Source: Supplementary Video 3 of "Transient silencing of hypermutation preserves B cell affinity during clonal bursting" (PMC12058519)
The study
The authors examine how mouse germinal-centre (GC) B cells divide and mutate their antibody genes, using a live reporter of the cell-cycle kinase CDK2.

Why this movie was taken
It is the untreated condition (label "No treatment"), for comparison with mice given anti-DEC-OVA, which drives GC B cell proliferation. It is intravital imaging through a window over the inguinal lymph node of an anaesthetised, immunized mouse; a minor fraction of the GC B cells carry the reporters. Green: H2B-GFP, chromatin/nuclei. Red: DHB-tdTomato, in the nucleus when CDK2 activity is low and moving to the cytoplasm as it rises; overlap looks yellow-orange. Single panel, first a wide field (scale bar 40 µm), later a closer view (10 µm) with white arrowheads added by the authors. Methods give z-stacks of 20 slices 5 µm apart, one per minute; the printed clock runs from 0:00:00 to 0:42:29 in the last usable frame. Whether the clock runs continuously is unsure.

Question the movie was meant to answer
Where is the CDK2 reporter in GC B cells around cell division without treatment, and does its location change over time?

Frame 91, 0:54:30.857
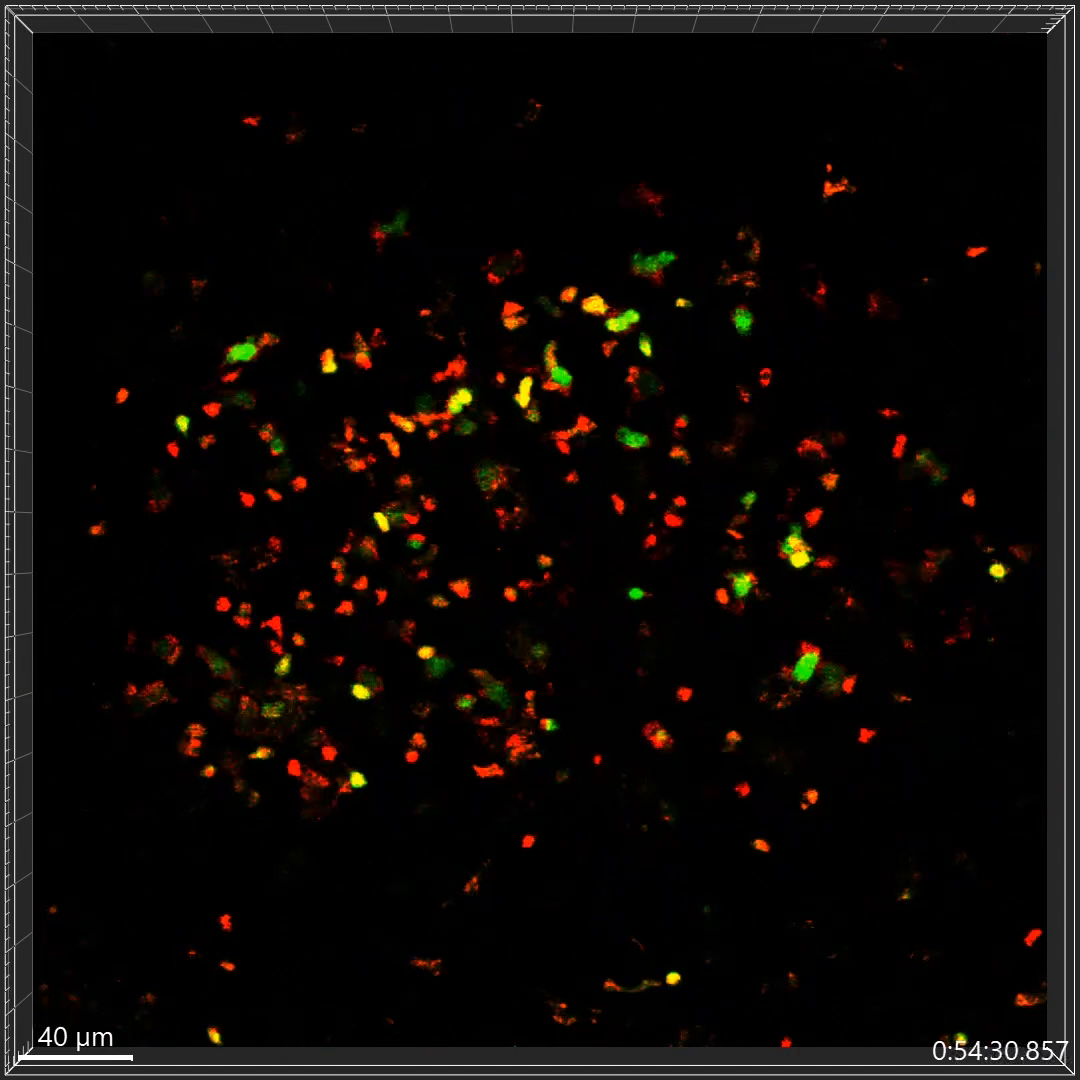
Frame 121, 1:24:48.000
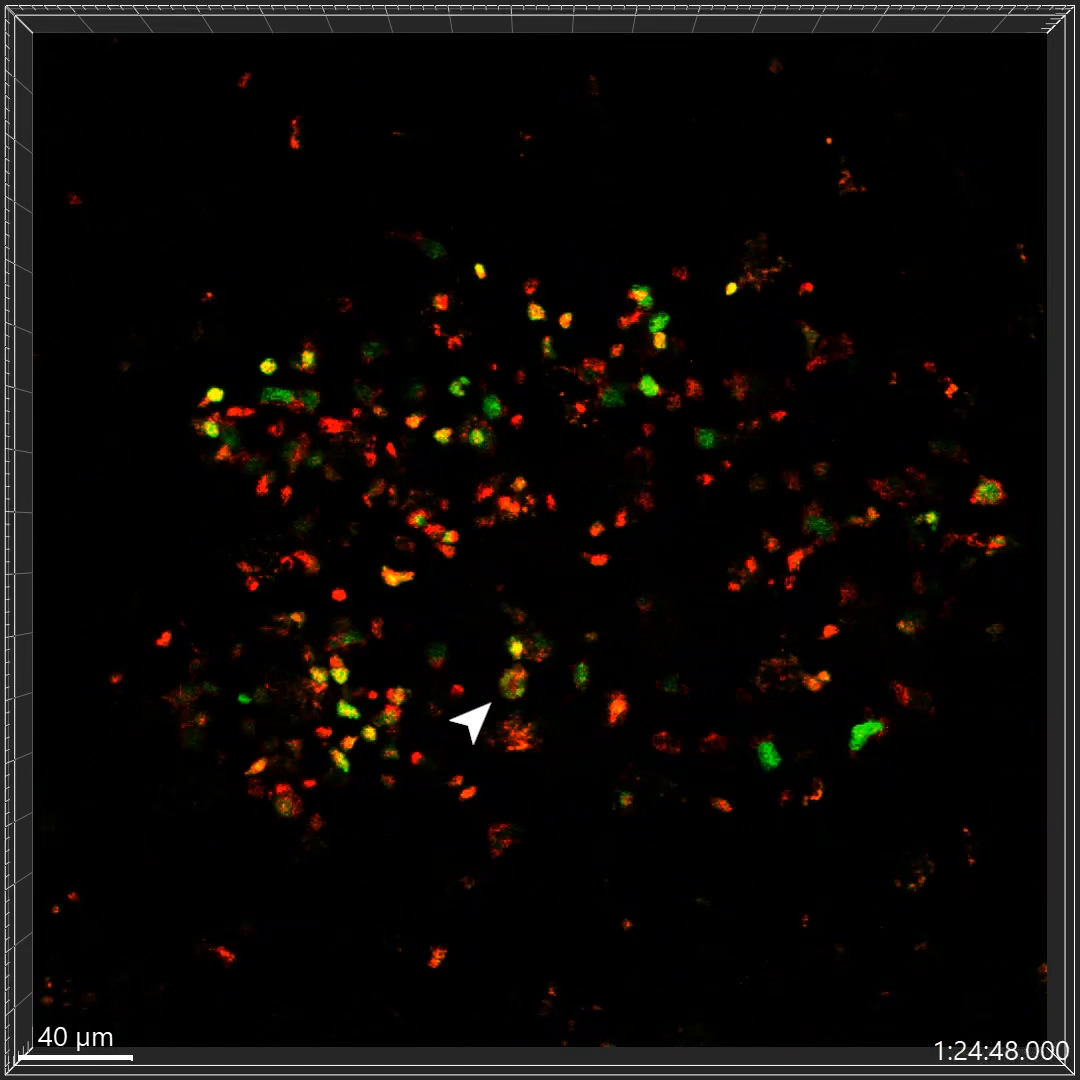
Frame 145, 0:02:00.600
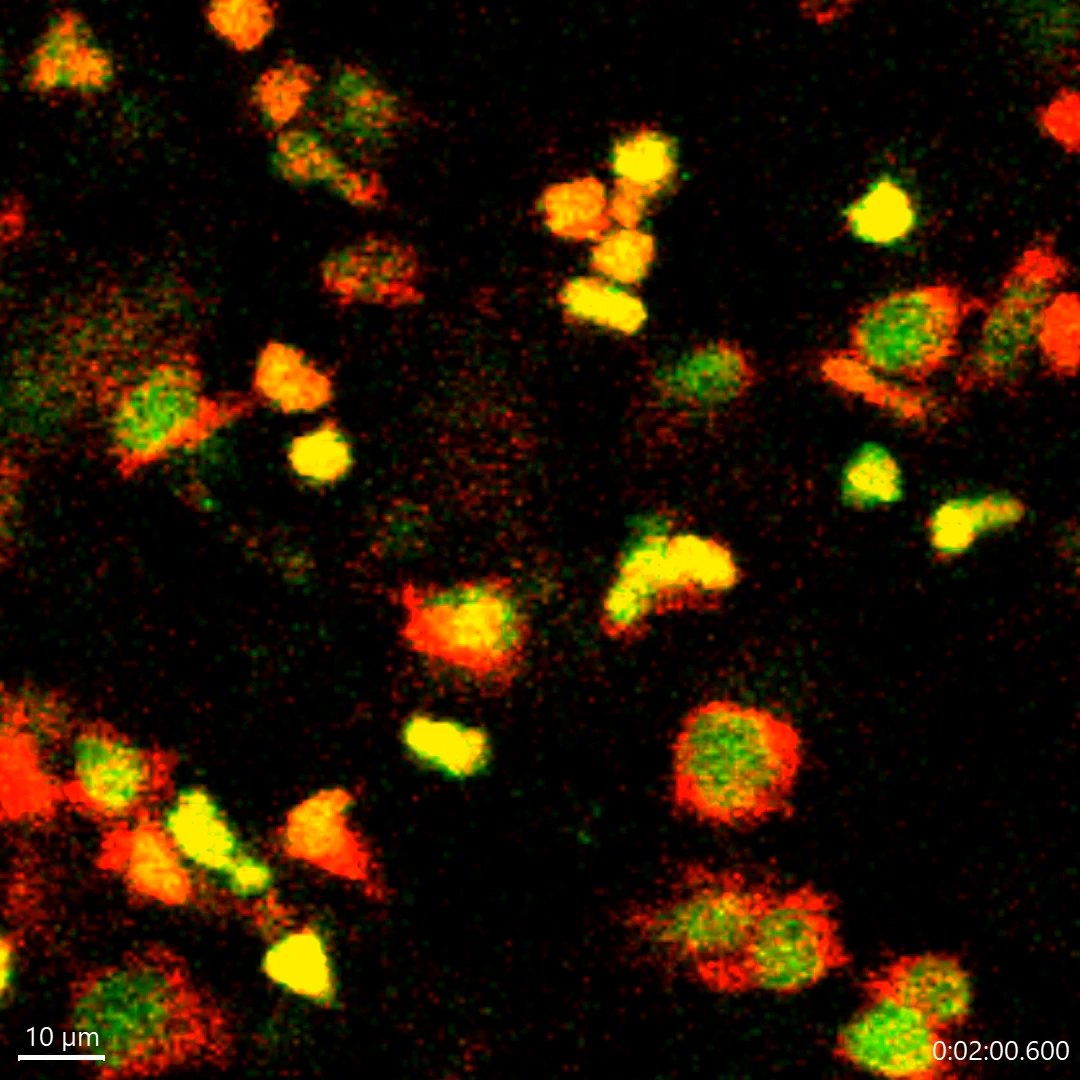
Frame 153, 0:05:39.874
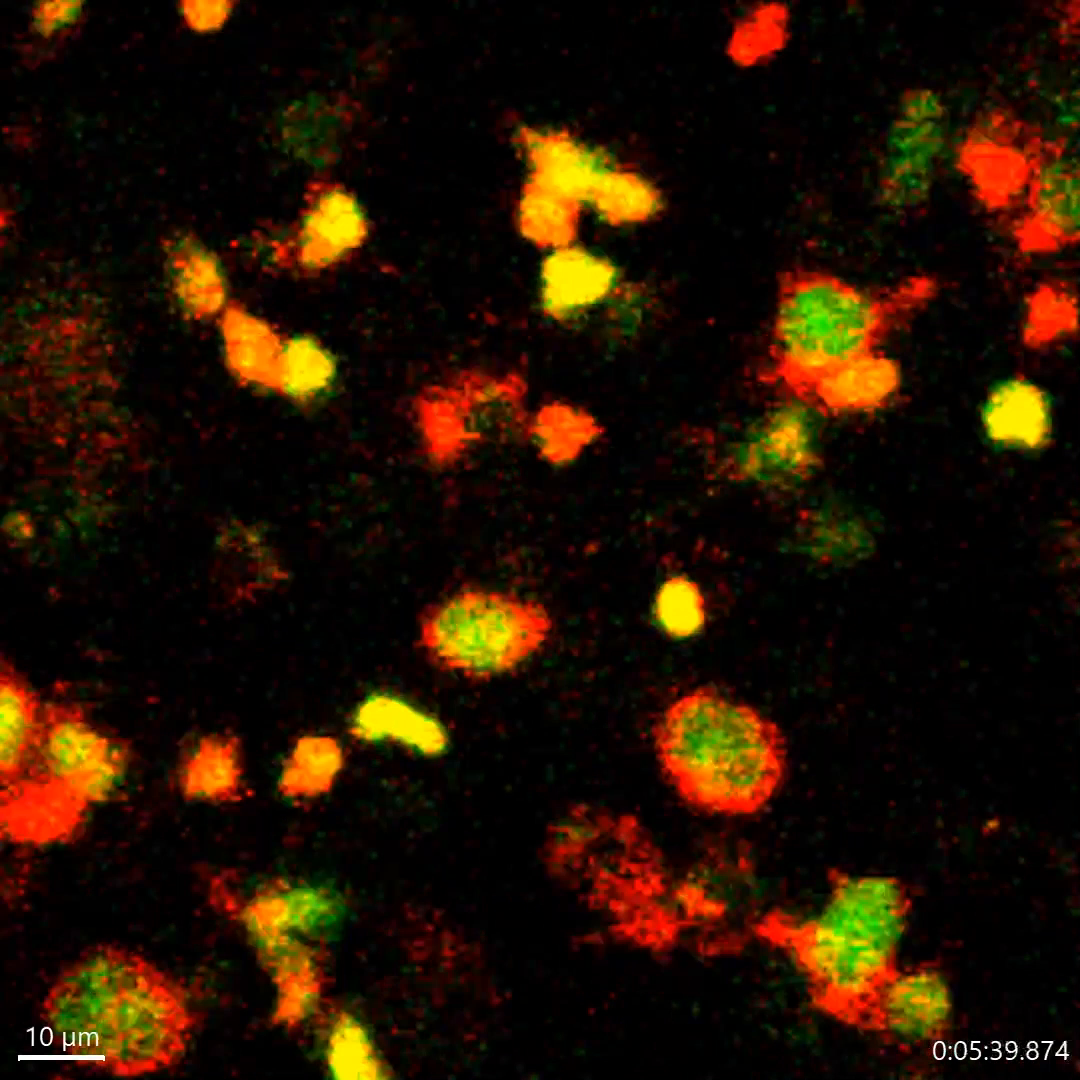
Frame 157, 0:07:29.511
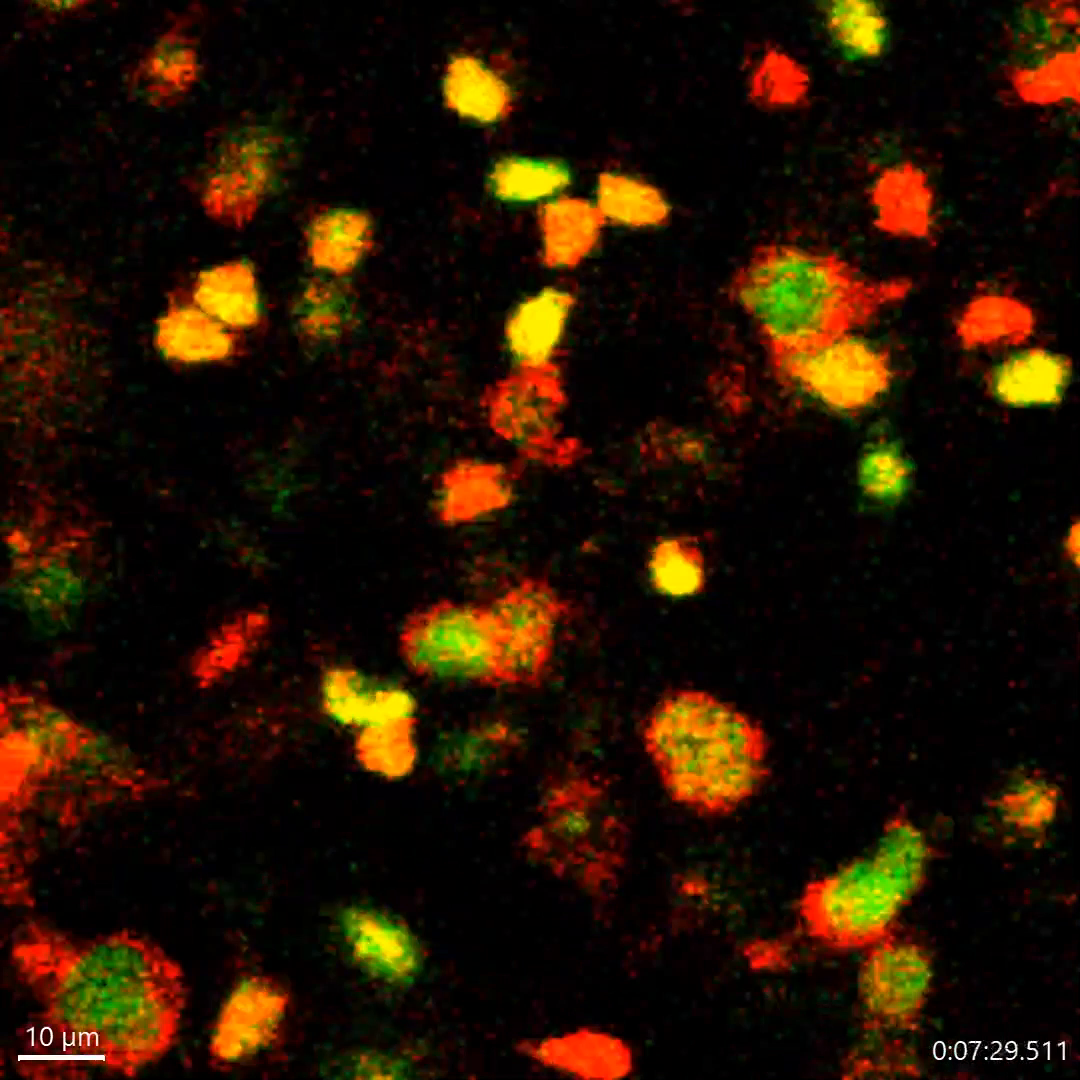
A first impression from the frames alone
A candidate untreated sister pair stays H2B-dominated without visible nuclear DHB return, unlike the later pair. Seen: an H2B ring near 0:58 becomes two H2B bodies by about 1:03. These are traceable to about 1:19, and an H2B-rich pair beyond the upper edge keeps close company to about 1:45 with no clear DHB over the nuclei. In the close view, DHB enters the daughter nuclei about 9-11 min after anaphase. Known from other cell types: newborn cells can divide into CDK2-low and CDK2-rising fates. Inference: if both tracks are right, untreated GC B cells may differ in whether they pass through a low-CDK2 phase, including some that keep CDK2 up as in continuous cycling. Weak DHB expression or a swap in the crowd at 1:19-1:27 could explain it.

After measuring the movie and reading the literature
Green-looking sister cells hold nuclear CDK2 reporter
Two sister B cells that looked as if their CDK2 sensor stayed out of the nucleus in fact show a faint sensor signal over the nucleus and little around it, and the same division appears to be the paper's own example of sisters that fall to low CDK2.

The claim needs three tests: that the late pair is the mitotic pair, that its reporter is readable, and that it lies outside the nucleus. The third came out against the claim. Raw-stack C/N and total DHB, which would be decisive, cannot be measured here.

The division is real. A chromatin ring (frames 93-95) becomes two H2B bodies by frame 99, and these can be followed for about 42 minutes. A yellow cell overlaps the upper sister at 117-121, but two and only two bright, low-red H2B bodies leave the edge together.

DHB reports CDK2 by location. Here red is dim but lies inside the H2B outline. In 19 of 20 measurements from frame 123 on, rim-to-nucleus red is below 0.53 (median 0.29). Equally dim isolated cells in the same field fall below that in only 9 of 24, and the highest show a visible rim, so dimness alone does not hide cytoplasmic reporter. In Video 4, after anti-DEC-OVA, 1 of 16 values is below 0.53; that is one division under a different display. The pair looks green because H2B is bright and DHB weak; red raised fourfold makes the nuclei yellow.

Three results limit this. The mother and newly separated sisters already read about 0.2-0.5, so I see where the reporter is late on but cannot show it returning. Late red rises and falls with green (r=0.81), so some bleed-through is possible, although the pixel floor is low and the lower sister's red roughly doubles at similar green. And the ratio is not calibrated to the paper's.

The source paper supplies what the movie cannot. Its Fig. 3l '0 h' series appears to be this division: frames 95 and 99 match its first two panels in several neighbours, and frame 125 resembles the last. I matched by eye; the 15-minute panel has no single matching frame, and one neighbour in frame 125 is missing from the figure. The printed ratios are 0.60/0.63 at 15 minutes and 0.42/0.41 at 25, the latter below the 0.53 threshold. No visible untreated trace in Fig. 3m stays high.

So, for this one pair, the proposed high-CDK2 fate is not supported; it is most likely an example of the paper's own untreated result, misread through display scaling. A split between CDK-low and CDK-increasing newborn cells is established elsewhere, including in living animals (PMC7880687). Nothing new remains in this pair. Whether rare untreated sisters skip the low phase is untested.

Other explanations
1. These sisters keep CDK2 high (the first reader's idea). For: green-dominated look; the ratio is biased low here, so an intermediate state cannot be ruled out from rendered video alone. Against: 19/20 late values below 0.53 where equally dim cells can show a rim; printed Fig. 3l values; visible untreated traces in Fig. 3m end at about 0.5 or below. About 3%.
2. The red is mostly GFP bleed-through or colour compression and the reporter is unreadable. For: r=0.81 between red and green late; grainy red; low-red cells of similar green reach about 34. Against: pixel floor 5-7; the lower sister roughly doubles in red at similar green. About 12%; it too refutes the claim.
3. Track swap at 1:17-1:23, about 10% and overlapping the others. Against: two and only two bright low-red H2B bodies continue. The late pair is nuclear for DHB whoever it is, but would then say nothing of this mitosis.

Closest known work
PMC12058519 (opened): same reporter and untreated setting, apparently the same division; reports the opposite of the candidate. PMC7880687 (passages opened): DHB sensor in living C. elegans and zebrafish; CDK-low versus CDK-increasing exit from mitosis tied to quiescence or cycling, citing the 2013 MCF10A work; a real fate split, but not B cells. PMC5608403, PMC11236703, PMC7213986 (search abstracts only): variable CDK2, Rb-E2F and CDK4/6 activity in cultured cells. Nothing is left as new in this pair.

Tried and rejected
Wide-field ratio as a time course: rejected, since the mother is already low. Nuclear red alone as a CDK2 readout: rejected, it mixes expression, depth and bleed with location. Sister asymmetry at frames 99-107 (upper about 69-121, lower about 42-54): the upper sister lies by red cells, and the two are about equal by 131-137. Hand-placed ring controls: frame 99 reads 1.11 and frame 109 0.72; three others (0.64-0.92) segmented badly, so the automatic matched-dimness set replaced them. Video 4 wide pair with looser hand masks gave 6 of 8 at or above 0.53, lows 0.31 and 0.49; the exact same function as for the pair gave 15 of 16, low 0.45. Its close view gave 14 of 14 (0.53-0.87). Only one treated division was measured, and display differs.

